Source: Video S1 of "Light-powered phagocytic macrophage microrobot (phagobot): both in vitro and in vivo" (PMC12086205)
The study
The authors focus a 1064 nm near-infrared laser (beam about 2 µm wide) on single unmodified macrophages, in culture and in larval zebrafish, and test how the light affects the cells' state and behaviour.

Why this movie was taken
It is part of the first, basic test of a laser spot held on the membrane of one resting macrophage. The cells are RAW264.7 mouse macrophages on a glass-bottom dish at 37 °C and 5% CO2, seen in brightfield through a 60× water-immersion objective, with no fluorescent marker. There is one panel with black bars at the sides. Two cells are in view; at the start a red dot and arrow labelled "laser on" mark the beam on the upper cell, and the lower cell has no laser mark. A later label reads "laser off". The text describes this experiment as 3 min of irradiation at 60 mW, followed by further observation without light. "30X" is printed in the corner, probably the playback speed, though this is not stated. No clock is printed. Scale bar 5 µm.

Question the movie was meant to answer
Does the shape or edge of a resting macrophage change during or after local near-infrared irradiation, and if so, where and when?

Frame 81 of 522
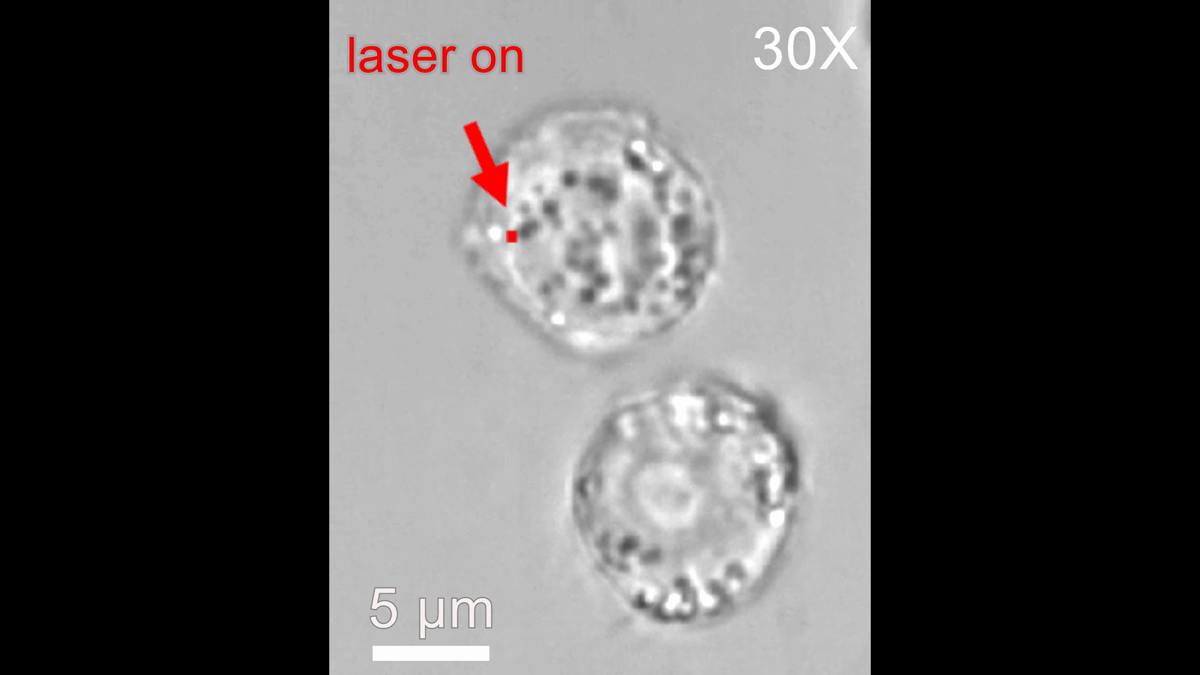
These are two RAW264.7 macrophages, phagocytes whose shape is set by the actin cortex beneath the plasma membrane. At rest, cortical tension and myosin contraction keep such cells compact. When a macrophage is activated, Rac and Cdc42 typically drive Arp2/3-branched actin that pushes the membrane out as ruffles, lamellipodia or filopodia. The experiment asks whether near-infrared light at one point on the edge can trigger that switch without drug or ligand. Plausible routes are mild local heating, opening of heat-sensitive calcium channels, or optical force on membrane and granules; brightfield cannot tell these apart.

Both cells are still rounded, about 10–11 µm across, with no long protrusions, consistent with a resting state. The irradiated cell is packed with dark and refractile granules, probably lysosomes, endosomes and lipid droplets. A thin, granule-poor rim surrounds them, as expected where cortical actin excludes organelles. The beam sits at the inner border of this rim, and the margin beside it bulges slightly. Because the laser is already on, that bulge may predate the light. The unmarked neighbour, with granules mostly at its periphery and a central ring that may be a nucleolus or vacuole, provides a same-dish comparison.

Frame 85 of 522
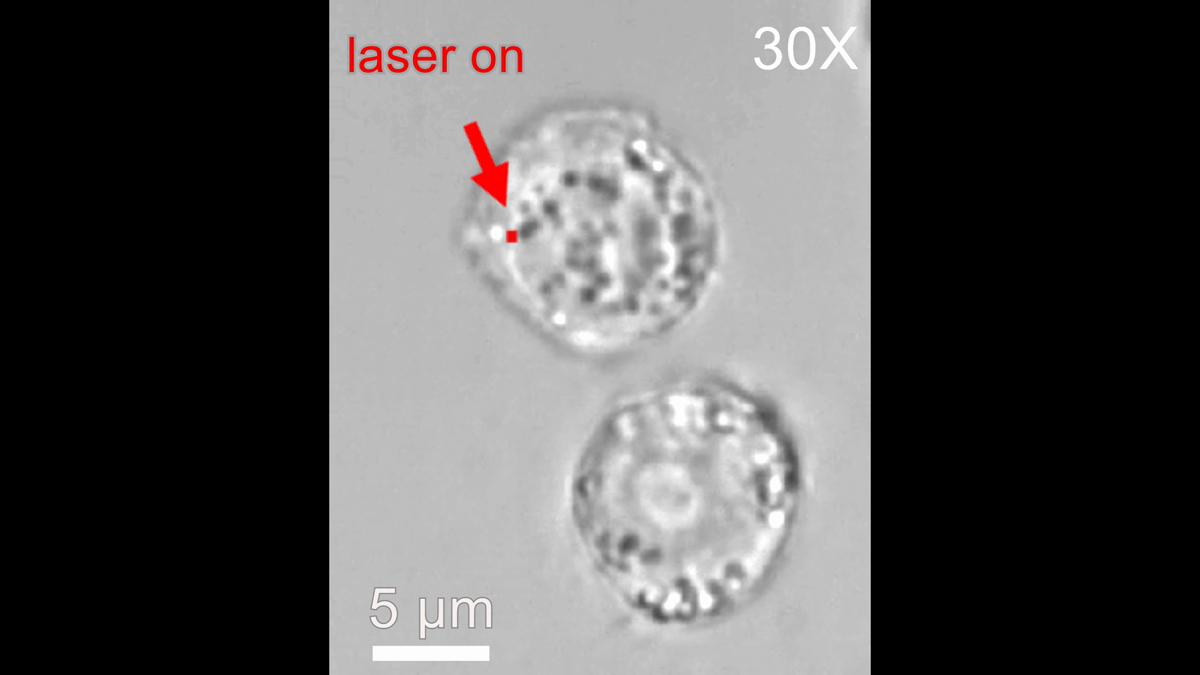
Neither macrophage visibly changed shape over these four frames, so the irradiated cell's cortex is still holding its rounded outline with the beam on. The slight bulge beside the beam neither grows nor retracts, and no ruffle or filopodium appears there. The refractile granule next to the beam shifts by only about 0.1 µm, and a granule far from the beam at the cell's lower edge shifts about as much. This is therefore no sign of optical trapping or directed transport. The unirradiated neighbour also keeps its margin, peripheral granules and central ring.

If playback is 30 times real speed at a typical video rate, the interval covers only a few seconds. Heating at a focused spot settles faster than that, whereas signalling through Rac and Arp2/3 to a visible protrusion usually takes tens of seconds to minutes in macrophages. The lack of change argues against an abrupt mechanical effect in this interval, but says little about a slower actin response.

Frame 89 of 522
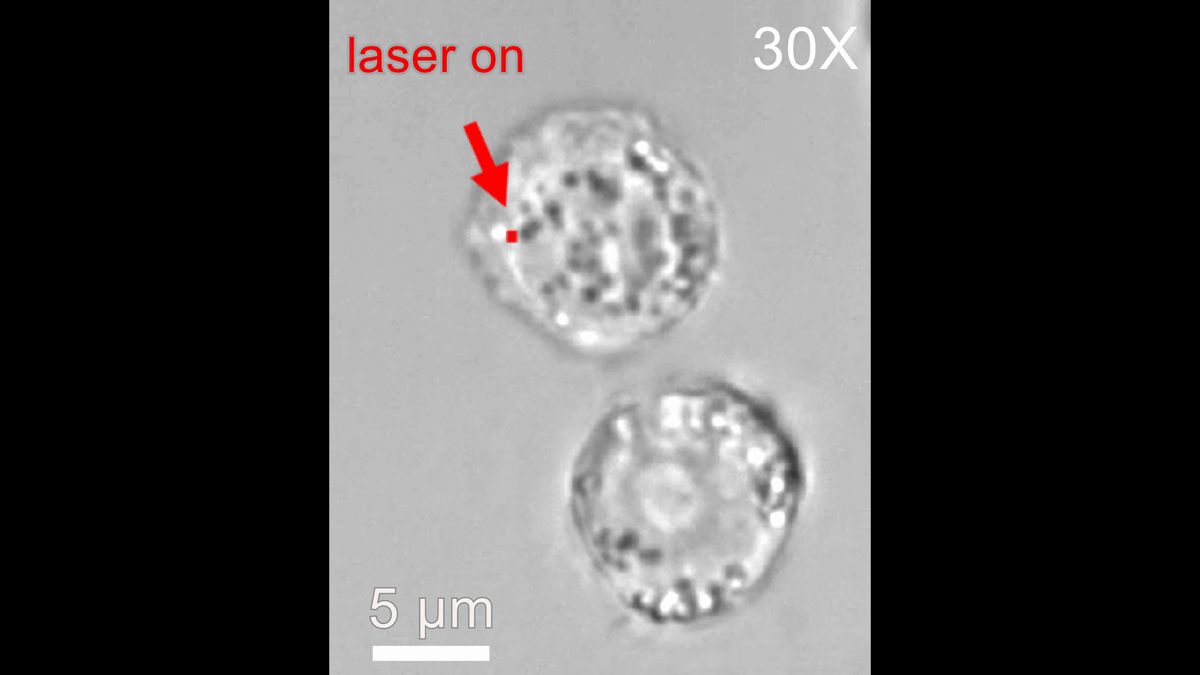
Both macrophages make small adjustments at their surface, but the irradiated cell has not yet protruded toward the light. Its sharp-edged cap, roughly a quarter turn around the margin from the beam, becomes softer and more mottled, as if a shallow membrane fold there had relaxed or tilted out of focus. The bulge beside the beam does not extend, and the adjacent granule moves only about 0.1 µm, as does one at the cell's lower edge.

The unirradiated neighbour changes at least as much: its margin facing the irradiated cell develops a gap or shallow notch about 1 µm wide, while the rest of its outline and the central ring persist. Small cortical folds turning over by actin and myosin could explain both changes, though a slight shift in focus could also break the edge contrast. Because the unlit cell does this too, such fluctuations are the baseline a laser response must exceed. The changes appear almost in one step, perhaps reflecting sparse image capture, so their true speed is unknown.

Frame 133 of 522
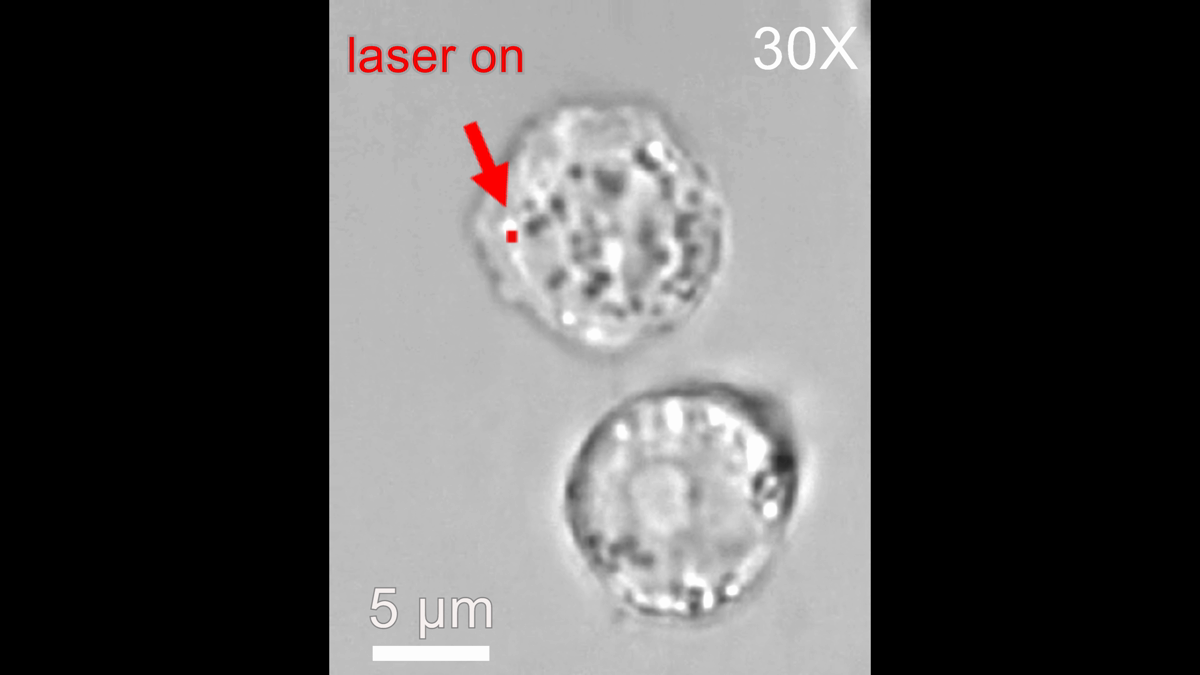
The irradiated macrophage still has not protruded toward the beam. If anything, its margin there draws back slightly: the bulge flattens by about 0.5 µm and a small step forms just below it. Local cortical contraction could do this, but granules across the cell also shift, by about 0.1-0.3 µm with roughly 3° of rotation. The neighbour's contents shift the opposite way, so this is the cell rolling on a loose footing rather than both cells drifting together. The refractile granule beside the beam moves about 0.5 µm, a small excess over that rolling and too little to establish optical trapping.

The unlit neighbour remodels more. Its marginal gap closes, its central ring becomes squarer, and late in the interval a faint grey veil swells at its far shoulder, probably a thin ruffle or shallow bleb. The gap was therefore transient. The stronger, smoother rim may partly reflect focus. If playback is 30× at about 30 frames per second, this spans roughly 45 s, so spontaneous edge activity still exceeds any response specific to the light.

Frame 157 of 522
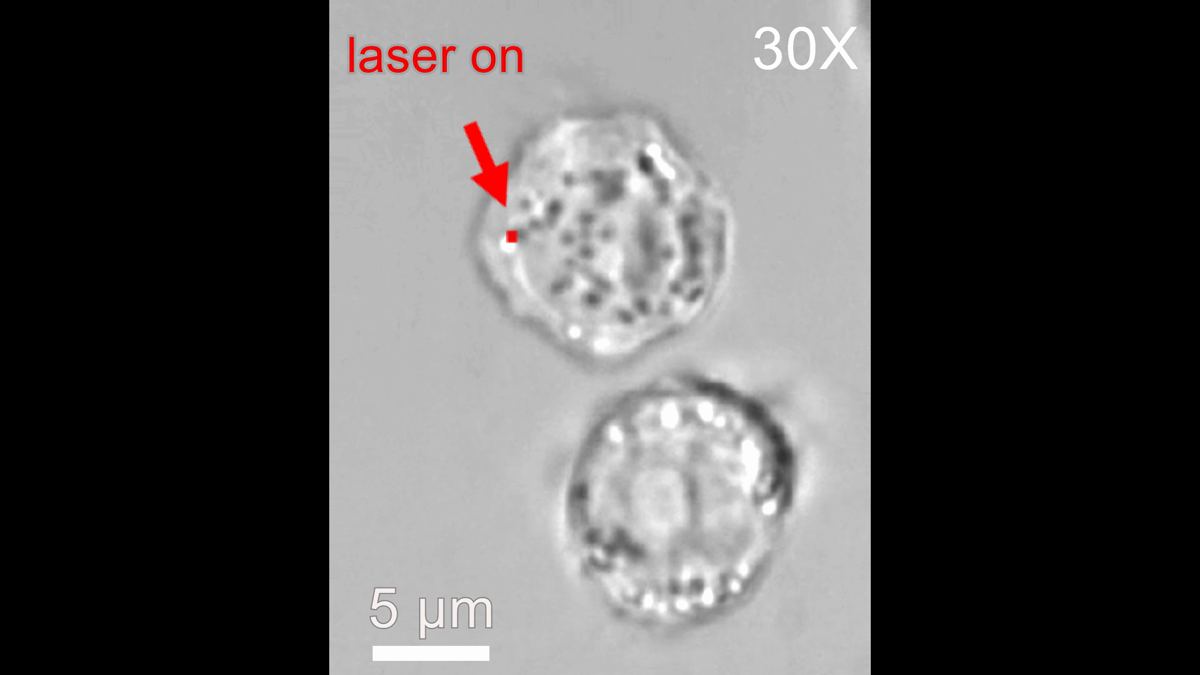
The irradiated macrophage rocks back about 3° and begins to extend membrane, but at its upper margin, roughly a quarter turn from the light. A faint grey veil reaches about 1-2 µm beyond that edge, probably a thin ruffle above or below the focal plane. It shows that this cell, like its neighbour, makes thin protrusions away from the beam.

On the lit side nothing comparable forms. The upper and lower margins both shift about 0.5 µm toward the neighbour, and granules beside the beam move more than those on the far side, as expected of a cell rolling on a loose adhesion. The refractile granule passes from one side of the beam centre to the other, about 0.8 µm. That argues against firm trapping, though it remains within the 2 µm spot. The small step below the beam softens, so local contraction there gains no support.

The neighbour's surface stays busier: its grey veil condenses into a dark crescent around the far shoulder, with a faint wisp outside. This fits a thin actin ruffle folding back better than a rounded bleb, although focus also changes along its rim. Its central ring persists. A light-specific response is still not evident.

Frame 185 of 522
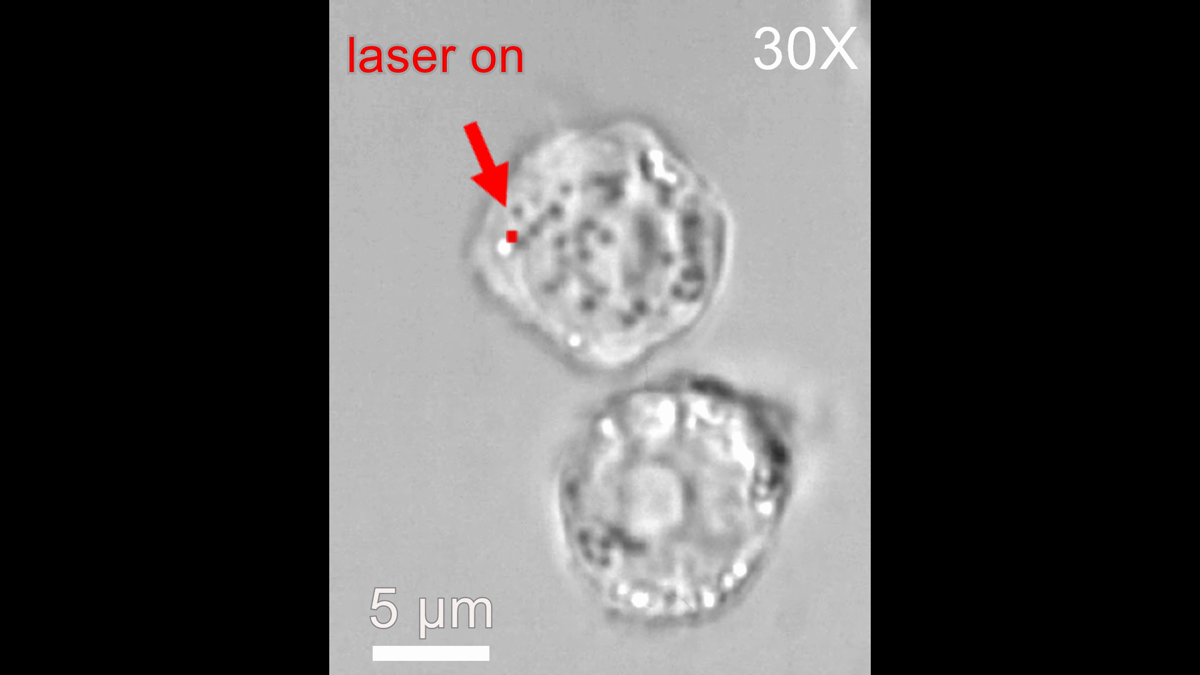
The irradiated macrophage now gives the first small hint of outward movement on its laser-facing side, though not yet a definite protrusion. The margin beside and just below the beam advances about 0.3-0.4 µm into a blunt corner while the opposite margin stays put, so simple whole-cell drift does not explain it. The advance comes early in the interval and is then kept. Local actin assembly could do this, but granules beneath the edge also move outward by about 0.2 µm, so slight spreading or rolling remains possible. The refractile granule follows the edge, away from the beam centre, which again argues against trapping. The upper margin becomes lobed with a shallow dip, and its faint veil persists, so the lit side is not the cell's only active edge.

The unlit neighbour still remodels more. Its dark crescent breaks into patches, and a pointed veil opens from the far shoulder, supporting a ruffle that folds and unfolds. Its opposite margin also shifts outward by about 0.3-0.5 µm. The irradiated edge's advance is therefore still within spontaneous activity, and its persistence will be the test. For the last dozen frames the picture is held almost unchanged, which looks like a stall in the recording and says nothing about the cells being still.

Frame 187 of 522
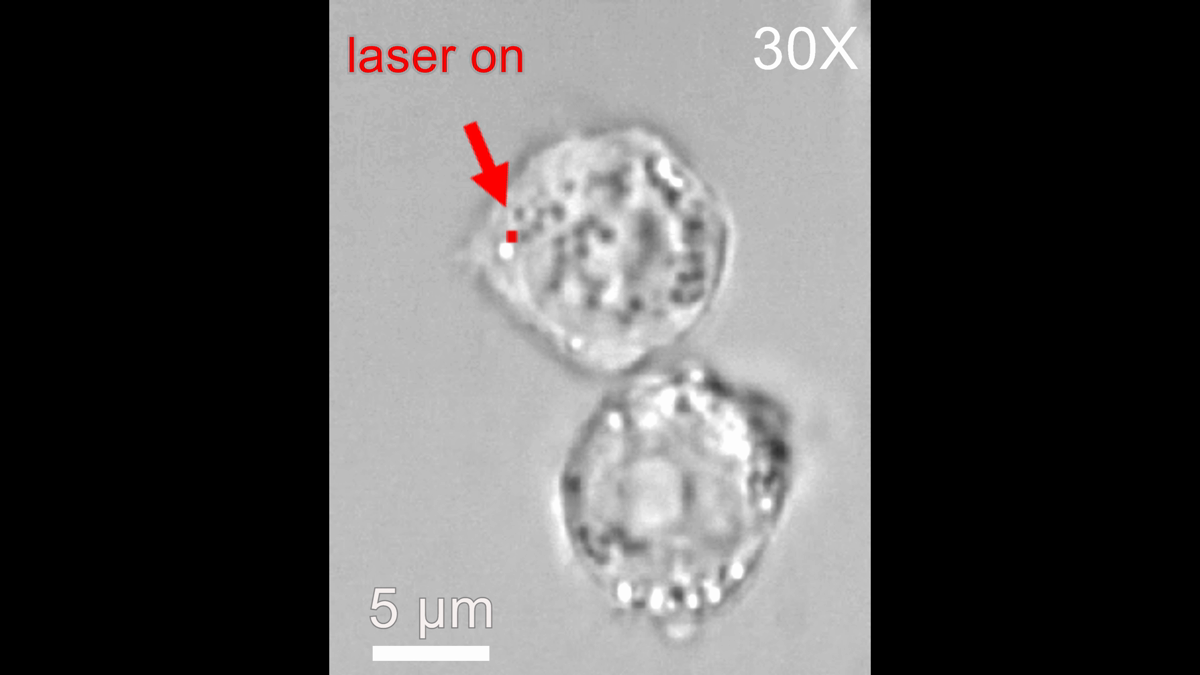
The irradiated macrophage now extends thin membrane from its laser-facing side while the beam is still marked on: the blunt corner just below the beam sharpens into a point, with a faint wisp reaching about 0.7 µm farther out. The far margin barely moves and the lobed upper margin flattens by about 0.4 µm, so drift alone does not explain the point. Branched actin pushing out a small ruffle or lamellipodium is the likely cause, with tilting of an existing fold an alternative. The refractile granule stays inside the edge and moves only about 0.1-0.2 µm, so the membrane is not simply following it. The fainter veil at the upper margin is still there.

The unlit neighbour still remodels strongly. Its margin bulges until its rim meets the irradiated cell's, its shoulder veil becomes a denser corner, and a rounded, granule-free bud about 1 µm wide appears at the opposite pole, probably a small bleb. The light's role therefore remains unproven, and touch between the cells is now a possible second stimulus. Both cells change together in one step, straight after the held frames, so the wisp may have grown at any point during that stall and its speed cannot be judged.

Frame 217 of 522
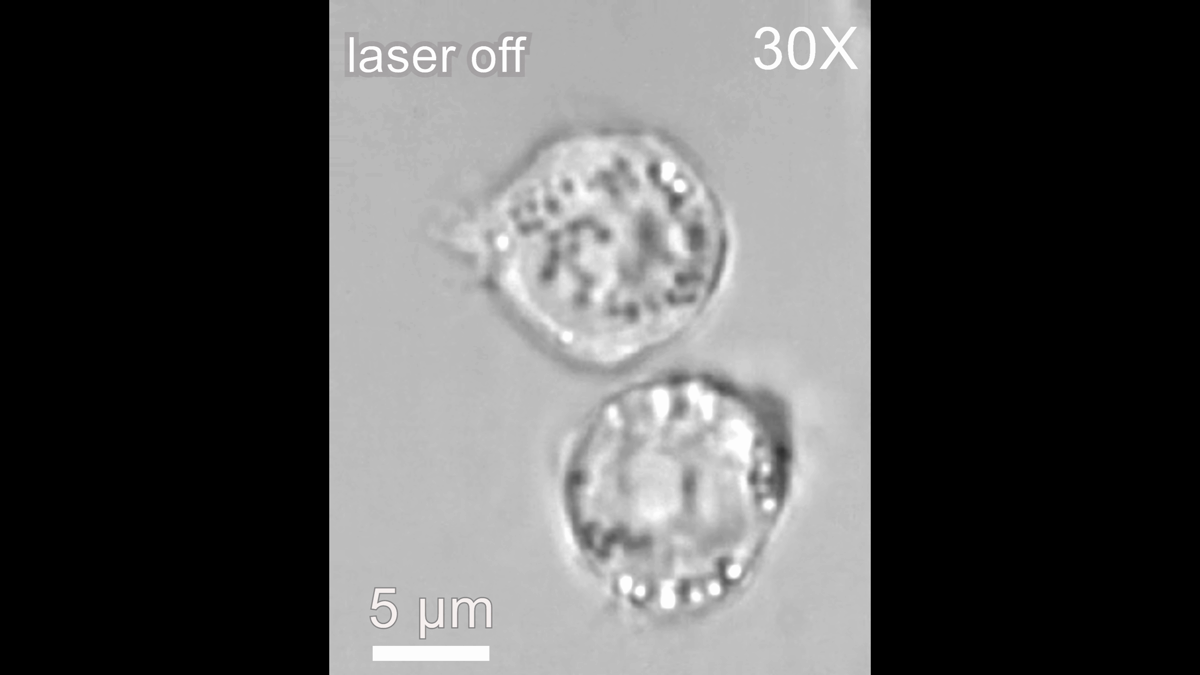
The irradiated macrophage keeps extending its protrusion after the light goes off, so growth no longer needs the beam. The small wisp lengthens by about 1 µm into a frayed, forked process reaching roughly 2-2.5 µm from the body, beside the former spot. The far margin barely moves, and both the granule near the spot and the one at the lower edge shift only about 0.4 µm, so rolling does not account for it. Continued growth argues against optical pulling and favours actin assembly, probably sustained by Rac or Cdc42 feedback; the forked tip suggests a ruffle with filopodia-like fingers. The faint veil at the upper margin meanwhile thins, so the formerly lit side becomes this cell's main active edge.

The neighbour quietens: its polar bud largely disappears, as a retracting bleb would, and its margin facing the irradiated cell rounds back, though the shoulder corner persists. The irradiated edge now stands out, but one cell cannot prove causation.

Timing stays uncertain. The laser is marked on for only 108 frames, about 1.8 min at 30× and 30 frames per second; if those frames cover the full 3 min, each stands for about 1.7 s. Growth is then about 1-2 µm/min, plausible for actin, and later times carry the same range.

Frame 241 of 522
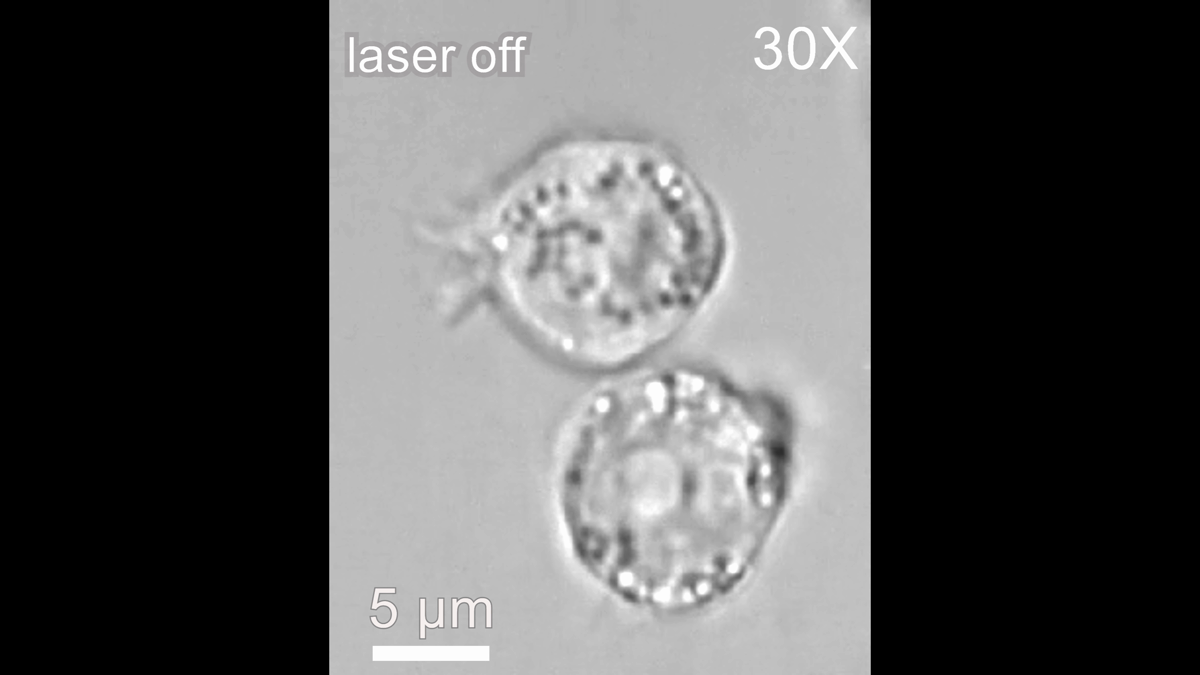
The irradiated macrophage is turning its single process into a broader, branching front, about 1-1.5 min after laser-off. A second finger emerges from the small spur just below the first. It lengthens in a few steps from about 0.4 to 2.4 µm, roughly 3-5 µm/min on average, while the older process advances only about 0.5 µm. The steps may come from sparse image capture rather than from bursts of growth. Faint membrane between the fingers suggests filopodia-like extensions within a thin ruffle, probably Arp2/3 branches with bundled filaments at the tips.

A new site beside the old one fits actin-activating signals spreading or persisting along the cortex better than slow elongation of one fibre pulled out by the light. The far margin and the granule at the base barely move, so the body is not yet following. Some interior granules shift 0.3-0.5 µm toward the front, through cytoplasmic flow or slight rolling. The faint veil at the upper margin has almost gone, which leaves the fingers as the cell's main protrusion.

The neighbour reshuffles granules and keeps its shoulder ruffle but sends out no comparable fingers, so the cells now differ more clearly.

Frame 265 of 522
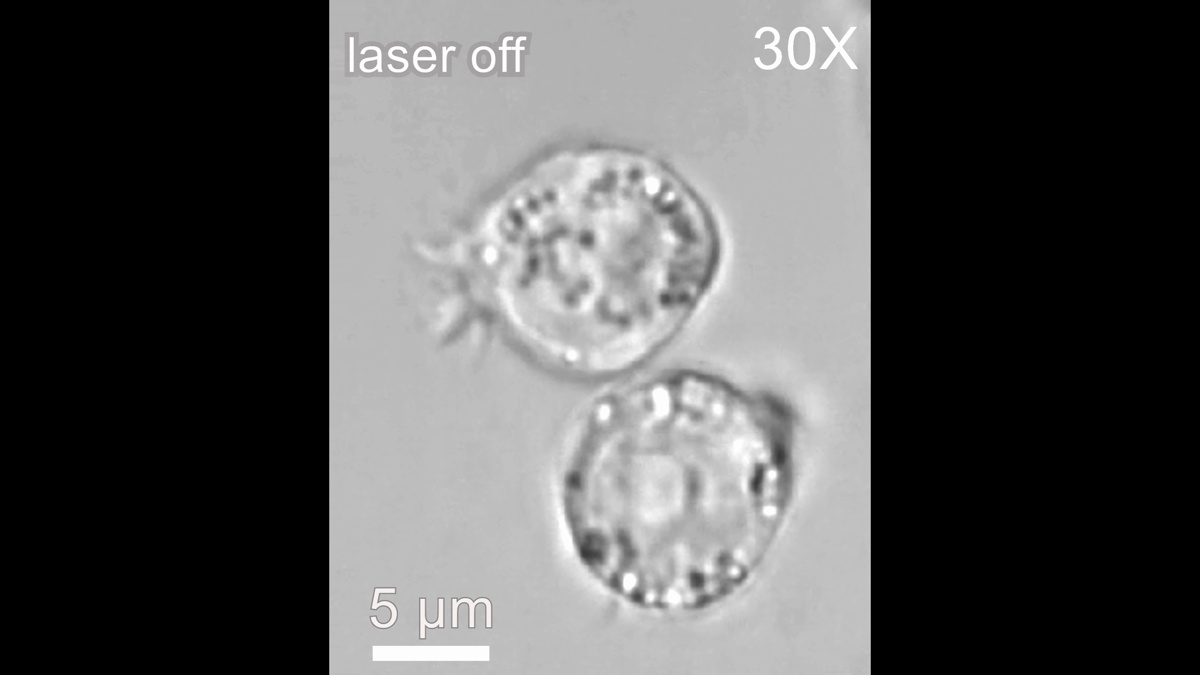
The irradiated macrophage is now branching its front rather than lengthening it. A third short finger appears beside the second at the lower base, making a small splayed cluster, while the oldest process gains almost no length and swings sideways by about 0.7 µm. New fingers beside existing ones suggest that actin nucleation persists locally more than a minute after laser-off, although a finger tilting into focus could look similar.

The cell body may be starting to follow: its far margin moves about 0.25 µm toward the fingers, and the refractile granule enters their base. Granules on opposite sides move by different amounts, a rotation of about 4°, perhaps because the front is gripping or pulling. True migration is not established.

The neighbour also shifts slightly in the direction of the irradiated cell's downward slide, so that component may be shared drift. Its shoulder ruffle narrows and a faint spike emerges at its lower edge, but no clustered front forms.

